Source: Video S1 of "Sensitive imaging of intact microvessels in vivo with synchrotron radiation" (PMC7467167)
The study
The authors develop an X-ray method that analyses how brightness varies over time at each pixel of a projection sequence, and test it for imaging vessels in live, anaesthetised adult male ICR mice given iodine contrast agent.

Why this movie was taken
The videos are raw projections used as input for the analysis. The caption gives no content. By file order this is probably the synchrotron recording of the middle cerebral artery territory, but the full-dose or the 10% diluted injection, or another region, cannot be excluded. In the brain experiments, 180 µl of iodine agent (280 mg I/ml at full dose) was injected through the external into the internal carotid artery at 133.3 µl/s. Monochromatic 33.3 keV X-rays (iodine K edge); greyscale transmission, single panel, no labels. Iodine absorbs X-rays and should darken where it is present; bone and soft tissue overlap in projection. Acquisition was 100 frames/s, 10 ms exposure; the file's frame interval and scale are not given.

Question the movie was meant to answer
What changes in brightness or position during the recording, where and when, and can any vessels be made out in the raw frames?

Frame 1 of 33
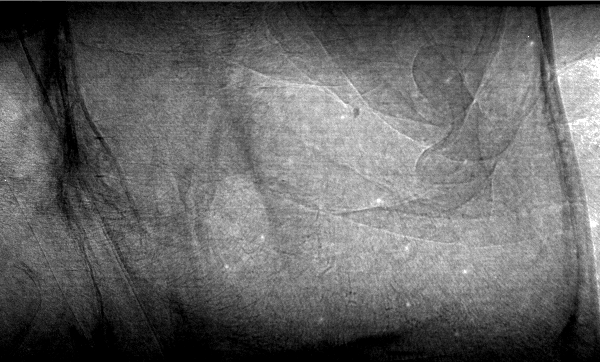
The system is probably the head of a live, anaesthetised mouse, in which the internal carotid artery feeds the circle of Willis and, through it, the middle cerebral artery supplying the lateral cortex and deep forebrain. Blood and brain absorb X-rays almost equally, so these vessels are nearly invisible until iodine replaces some of the blood. The experiment sends a short iodine bolus up the carotid and asks which points darken as it passes, separating moving blood from static bone.

Iodine has probably just begun to enter one artery. A long, soft-edged band follows the dense converging strands along their whole length and already absorbs up to about 15% more than the same tissue does without contrast, although the overlapping strands hide it from the eye. The strands themselves are static bone or tissue edges. In rats, cervical internal carotid injections fill the pterygopalatine artery more reliably than the intracranial carotid [PMC4015060], so this early vessel could be that extracranial branch; its identity is a guess. The rest of the field shows no arterial tree. The thin curves, overlapping outlines, pale oval and tapering shadow above it are probably bone or skin and ear folds.

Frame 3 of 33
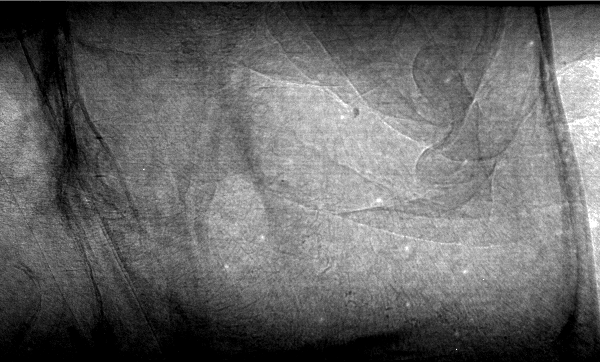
Iodinated blood is now arriving. The artery beneath the converging strands gains contrast steadily, its extra absorption rising from about 13% to 22%. A second, thick vessel opacifies beside the top of the strands: its entering arm is already strong, and contrast is just starting into the vertical course that leads away from it. This second vessel is probably the internal carotid on its way to the brain, because it enters from the same side as the first and fills from that end. The remainder of the head, including the tissue around the pale oval, shows no filling yet.

The strands and the long marginal band also begin a small common sideways shift, while the overlapping folds and central tissue move less. The overlapping edges and small whole-field brightness changes conceal the filling in a casual view, but neither would darken two smooth, continuous courses together. The file's frame interval is unknown, so the arrival cannot be put in milliseconds.

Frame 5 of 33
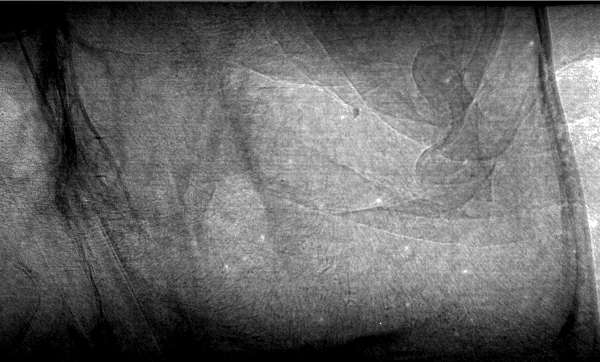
The iodine front advances down the vertical artery beside the converging strands. Its extra absorption rises from about 4% to 16%, and the darkened column lengthens away from the thick entering arm, so flow runs toward the level of the pale oval. A branch that leaves the top of this artery in the opposite direction fills too. The artery beneath the strands continues to gain contrast. The middle cerebral territory beyond remains unfilled, as expected if the bolus has only reached the carotid trunk.

The animal also moves. The strands and marginal band slide together by less than a tenth of the vertical artery's width, the oval's edges move about half as far, and the folds move least. This smooth, graded displacement is probably the start of a breath. It leaves paired light and dark edges along bony borders, unlike the one-sided darkening of a filling vessel. The broad shadow beside the oval does not darken and is probably static tissue.

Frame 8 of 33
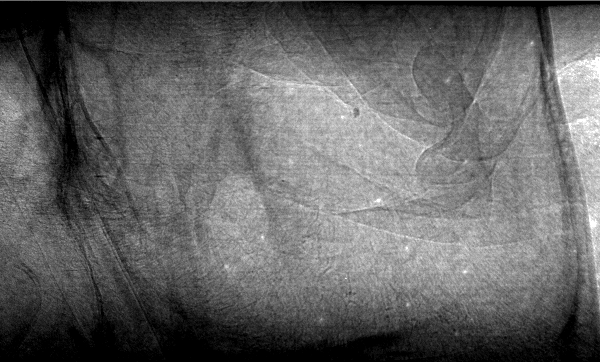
The iodine front pauses, then moves on. The vertical artery's contrast hardly changes through most of the interval, at about 16%, and the leading tip stays near the same place. At the end it rises to about 22% and the tip reaches the sharp bend beside the lower end of the strands. Such stop-and-go advance fits pulsatile arterial flow, with contrast carried forward in systole and slowing in diastole, although pulsing of the injection could do the same. No vessel beyond the bend has filled.

The strands and marginal band reach their greatest displacement early in the interval and then return almost to their starting positions. The excursion is brief, smooth and shared by structures on both sides of the head, so it is probably one breath moving the body. The overlapping folds move far less. The broad shadow beside the oval neither deepens nor extends, which supports static tissue.

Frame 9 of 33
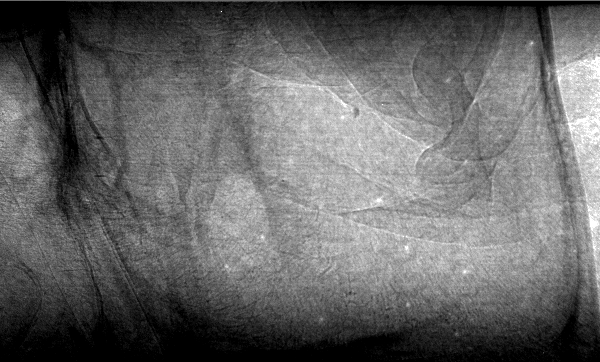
Iodine rounds the bend and enters the cerebral artery beyond. At the bend, extra absorption jumps from about 7% to 25% in this step, and a thin column appears about halfway along the curved course toward the pale oval. The order, from vertical trunk to bend to curved branch, shows flow away from the carotid. A curved artery leaving the end of the carotid toward the side of the brain fits the middle cerebral artery, although one projection cannot prove it.

The narrow soft shadow beside the converging strands is therefore an iodine-filled vessel, not a chance contrast change between exposures. The strands, oval, folds and marginal band have settled to within a small fraction of an artery's width of their first positions, so tissue sliding cannot explain this new course. The broad shadow above the oval does not change.

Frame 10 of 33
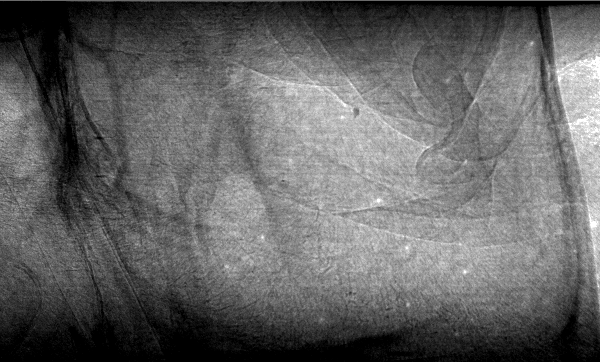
The iodine front runs on along the curved artery, probably the middle cerebral, and crosses the lower part of the pale oval. Its extra absorption rises from about 3% to 8%, and the bend behind it deepens from about 25% to 32%, so contrast is still being delivered from the carotid. The oval's lower edge looks less distinct because the filling vessel now passes over it.

The front covers roughly half of the distance from the bend to the far side of the oval in this one step, while the trunk fills no faster than before. This is brisk arterial transport, but without a frame interval or scale it gives no speed. Tissue borders stay in place, so the change is filling and not sliding. The branches beyond the oval are still empty, and the broad shadow above the oval keeps its density.

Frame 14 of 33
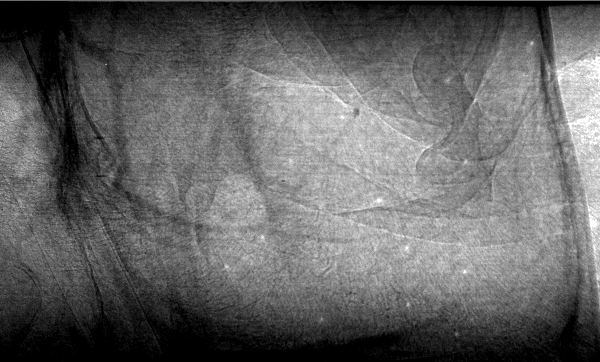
The arterial tree opens beyond the oval. The curved artery, probably the middle cerebral, rises from about 8% to 13% extra absorption and levels off. The front then splits just past the oval: one branch runs diagonally across the pale tissue toward the small dense spot, and the other continues below the folds. Both become visible from midway through the interval, after the trunk, so flow runs from carotid to branches.

A further branch below the curved artery behaves differently. Contrast shoots into it briefly, then disappears in the next frame while the carotid and curved artery stay dark. Blood without iodine must have pushed the contrast back or washed it through. This would fit a communicating artery of the circle of Willis, which in mice joins the carotid to the posterior cerebral artery [PMC5826213] and can receive unlabelled blood from behind; that identity is a guess. Tissue edges hold still throughout, so motion does not explain the flicker of this one vessel.

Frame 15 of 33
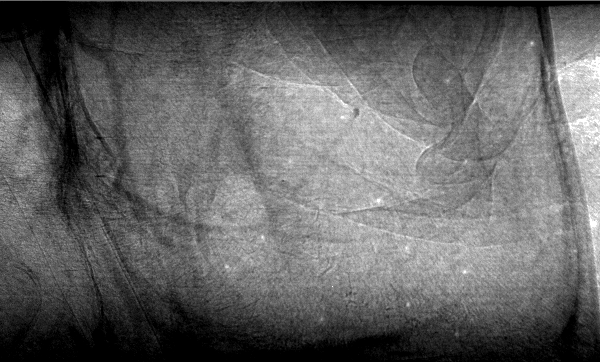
Contrast surges again into the branch below the curved artery. Its extra absorption rises from about 2% to 11% in this single step, and the column extends well beyond the point it reached in its earlier brief filling. Meanwhile the carotid trunk and the curved artery stay near constant. The pressure balance at this junction probably favours the injected side now, so iodinated blood displaces the unlabelled blood that had cleared the branch.

Farther out, the branch that continues below the folds fills past its own next fork, and the diagonal branch deepens slightly, so the bolus is still spreading down the tree. The narrow shadow alongside the strands is the filled vertical trunk, which connects through the bend to the curved artery. The folds, outlines and marginal band keep their positions, so this step contains no resolvable breathing movement. The broad shadow beside the oval shows no gain.

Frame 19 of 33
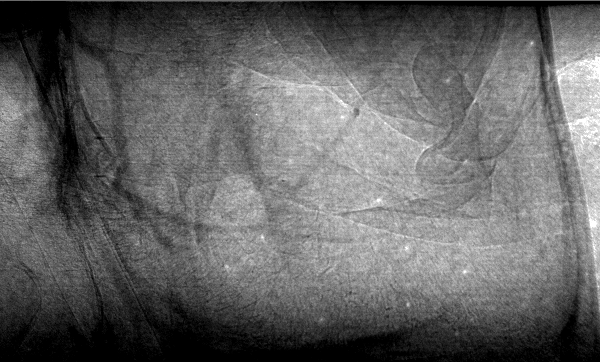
Two blood streams appear to compete in the branch below the curved artery. It fills along its whole length, then a clear gap opens beyond a small kink while a separate slug of contrast remains farther on. By the end the slug has moved away and only the stretch before the kink is dark. Unlabelled blood probably enters at the kink and carries the slug onward, as expected where a communicating artery meets the posterior cerebral artery. A steady injection alone would not break the column.

Elsewhere the tree keeps filling outward. The diagonal branch becomes traceable toward the small dense spot, the distal branch shows its fork, and fine twigs appear in the tissue beside the vertical trunk. The carotid and curved artery hold or gain contrast slightly, so washout has not begun there. The broad shadow above the oval does not change and is probably static tissue. The strands start to shift slightly only at the end.

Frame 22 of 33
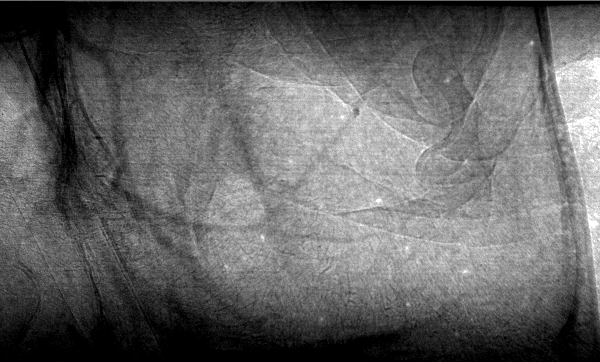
The branch below the curved artery refills along its whole length, its extra absorption rising from about 12% to 21%, so iodinated blood again dominates the junction with its unlabelled supply. The carotid trunk and curved artery are near plateau. Contrast keeps extending into the finer distal branches, and the diagonal now continues past the small dense spot, so it does not end there.

The zone where the diagonal meets the curved artery, just beyond the oval, is a true fork, because both branches filled in sequence from the same trunk. The shadow descending to it from above the oval gains no contrast and is probably static tissue crossing the view. No course of the carotid tree clears.

A second movement begins: the strands and marginal band slide together by up to nearly a tenth of the vertical artery's width, and the folds move much less. It resembles the movement early in the recording and is probably another breath. Its paired light and dark edges could be mistaken for new vessels near the strands.

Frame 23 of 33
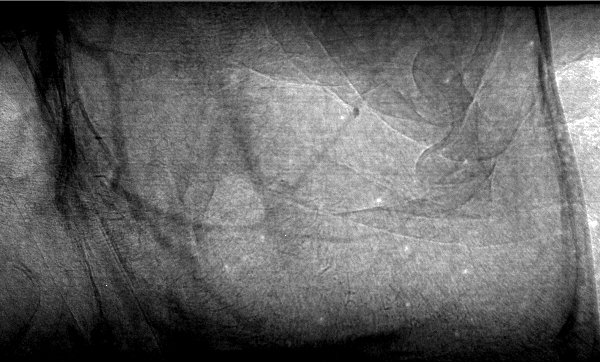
The main arteries remain filled with little net change. The carotid trunk, vertical artery, curved artery and distal branches all keep their contrast within a few percent, so iodinated blood is entering about as fast as it leaves. The vertical artery does not measurably darken in this step. The branch below the curved artery weakens slightly, in keeping with its repeated rise and fall.

The soft course below the fold edges, beyond the oval, is the more distal of the two branches of the curved artery. It filled after the trunk, connects to the fork and keeps its contrast here, so it is a vessel and not another fold.

The strands and marginal band reach the peak of their second sideways excursion, about a tenth of the vertical artery's width, while the folds are nearly still. The movement repeats the earlier one after roughly 17 frames and is probably breathing.

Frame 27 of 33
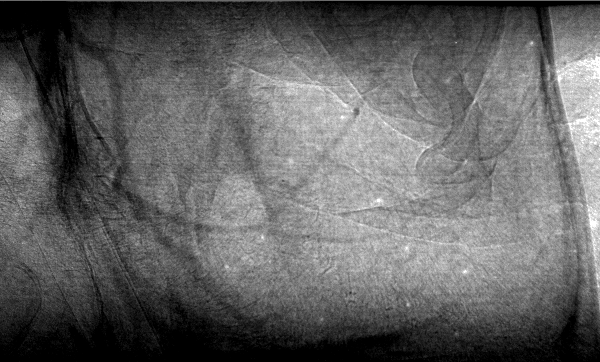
The arterial tree stays filled, and its finer branches still gain iodine. The vertical trunk rises only slightly, from about 29% to 31% extra absorption, and the curved artery is constant, which fits an upstream plateau with slower filling downstream. Side twigs of the diagonal and of the distal branch become more complete. The branch below the curved artery dips early in the interval and then recovers, another cycle of its competing supply. Its peaks come about every five to six frames, so arterial pulsation is a plausible cause, although the injection pump cannot be excluded.

The strands and marginal band recoil from the peak of the second movement to their starting positions, ending a probable breath. The small changes along tissue borders and around the oval follow this return. The shadow above the oval shows no uptake. No course clears, and no separate venous filling can be identified.

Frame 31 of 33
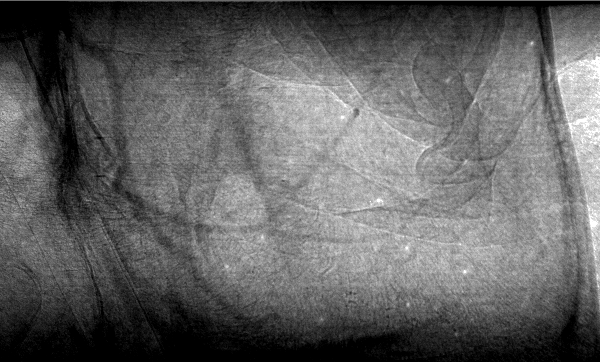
The larger arteries have reached a plateau, with iodinated blood entering about as fast as it leaves. The carotid trunk, vertical artery, curved artery and diagonal all keep their contrast. The branch below the curved artery still rises and falls by a few percent, so it alone seems to receive a changing mixture of iodinated and plain blood. The tissue beside the vertical trunk has also become diffusely darker, by about 2% relative to the central pale tissue. Iodine entering vessels too small to resolve would do this, though overlapping twigs or slow beam drift could contribute.

A plateau fits an injection still in progress: the stated volume and rate would take about 1.35 s to deliver. Contrast probably displaces much of the carotid blood. The file's unknown interval prevents a direct check, and no vein is identified by delayed filling.

The strands, folds and marginal band are at rest, so this interval falls between the probable breaths.

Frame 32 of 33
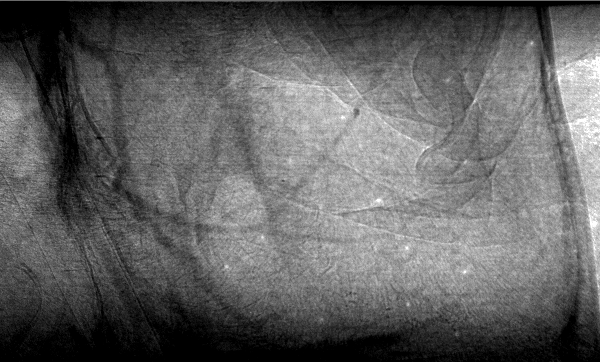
The arteries remain filled at the plateau. The carotid trunk, the curved artery, the diagonal and the distal branch keep their paths and contrast, so delivery and outflow stay balanced. The branch below the curved artery deepens a little, from about 21% to 24% extra absorption, as its next probable pulse of iodinated blood arrives. No course clears, so there is no washout here to separate artery from vein by timing.

The thin borders beyond the oval do not move measurably, and neither do the strands or marginal band. Differences along the bright-rimmed edges are therefore small exposure changes, not skin or ear folds sliding. The soft distal course below them keeps its contrast and is an arterial branch already filled from the fork beyond the oval.

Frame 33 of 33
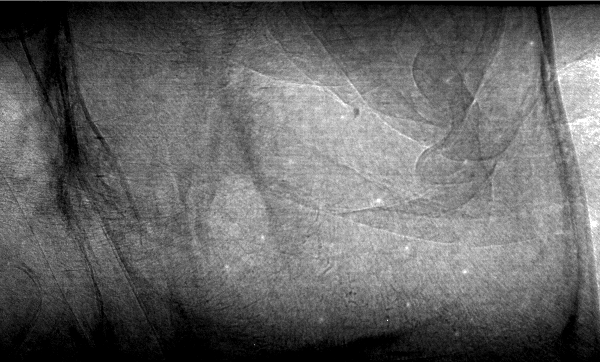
Every iodine-filled vessel vanishes in this single step: the artery beneath the strands, the carotid trunk, the curved artery, the branch below it and the diagonal all lose their contrast together. Even the artery beneath the strands is paler than at the beginning of the recording, and the slight diffuse darkening beside the trunk is gone. The strands, oval, folds and marginal band stay in place, so tissue sliding cannot explain the loss. It confirms that these courses owed their darkness to iodine.

This is probably not physiological washout. Blood would clear trunk before branches, over several frames, and would leave contrast in small vessels and veins. The likelier explanation is that the last frame is a contrast-free exposure taken before injection and placed at the end as a reference; another of the study's videos also ends abruptly in a frame without its vessels. A long recording gap cannot be ruled out.

The tapering shadow above the oval remains unchanged, so it is static tissue.

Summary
The recording catches an iodine bolus spreading from a carotid trunk through a branching arterial tree, probably in a mouse head. Iodine is already entering the artery beneath the converging strands at frame 1. The thick trunk beside it fills from frame 2 and the vertical artery from frames 3-4. The front pauses near frames 5-7, rounds the bend at frames 8-9, crosses the pale oval at frame 10 and splits beyond it at frames 11-13 into the diagonal and a distal branch. Finer twigs keep gaining contrast through the twenties, while the trunk and curved artery hold a plateau to frame 32. The branch below the curved artery fills, clears and refills, probably because iodinated and plain blood compete there. At frame 33 all contrast vanishes at once, below even the frame 1 level, so that frame is probably a contrast-free reference placed at the end and not washout. The strands and marginal band make two brief sideways excursions, at frames 3-8 and 19-25, probably breaths.

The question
Yes, vessels can be made out in the raw frames, though the earliest ones are much clearer when compared with the contrast-free last frame. Darkening begins in the strand artery and trunk (frames 1-3) and travels outward through the vertical artery, the curved artery (frames 9-12) and its two branches (frames 11-16), so flow is from carotid to periphery. Extra absorption levels off near 30% in the vertical artery, 14% in the curved artery and 8-10% in its first branches. Position changes are small: the strands and marginal band move by up to about a tenth of the vertical artery's width, the folds far less. The shadow above the oval is static. The branching pattern fits the middle cerebral artery, but names remain guesses, as do dose, scale and frame interval. No washout or vein was identified.

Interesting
First, the branch below the curved artery fills at frame 11, empties by frame 12, refills, then at frame 18 shows a gap with a detached slug beyond a kink. Its peaks fall near frames 11, 16, 22 and 28. A communicating artery receiving unlabelled blood from the posterior circulation, with pulsing pressure, would explain this. I am confident of the emptying and refilling, less so of the cause; recording heartbeat and injection pressure together would test it.

Second, these rhythms hint that the file does not show every exposure. The probable breaths are about 17 frames apart and the probable pulses five to six. At 10 ms per frame they would mean about 340 breaths and 1,050 heartbeats per minute, well above the roughly 135 and 200 reported under ketamine/xylazine [PMC10911610]; isoflurane hearts beat much faster than that, but such a pulse is still implausible. A spacing of about 20-40 ms would fit better. Confidence is moderate; an electrocardiogram or the original timestamps would settle it.

Third, tissue beside the vertical trunk darkens diffusely by about 2% as fine twigs fill. This may be iodine reaching vessels too small to resolve, the start of a capillary phase. Confidence is low, because overlapping twigs and beam drift could contribute; a longer recording with a late venous phase would test it.

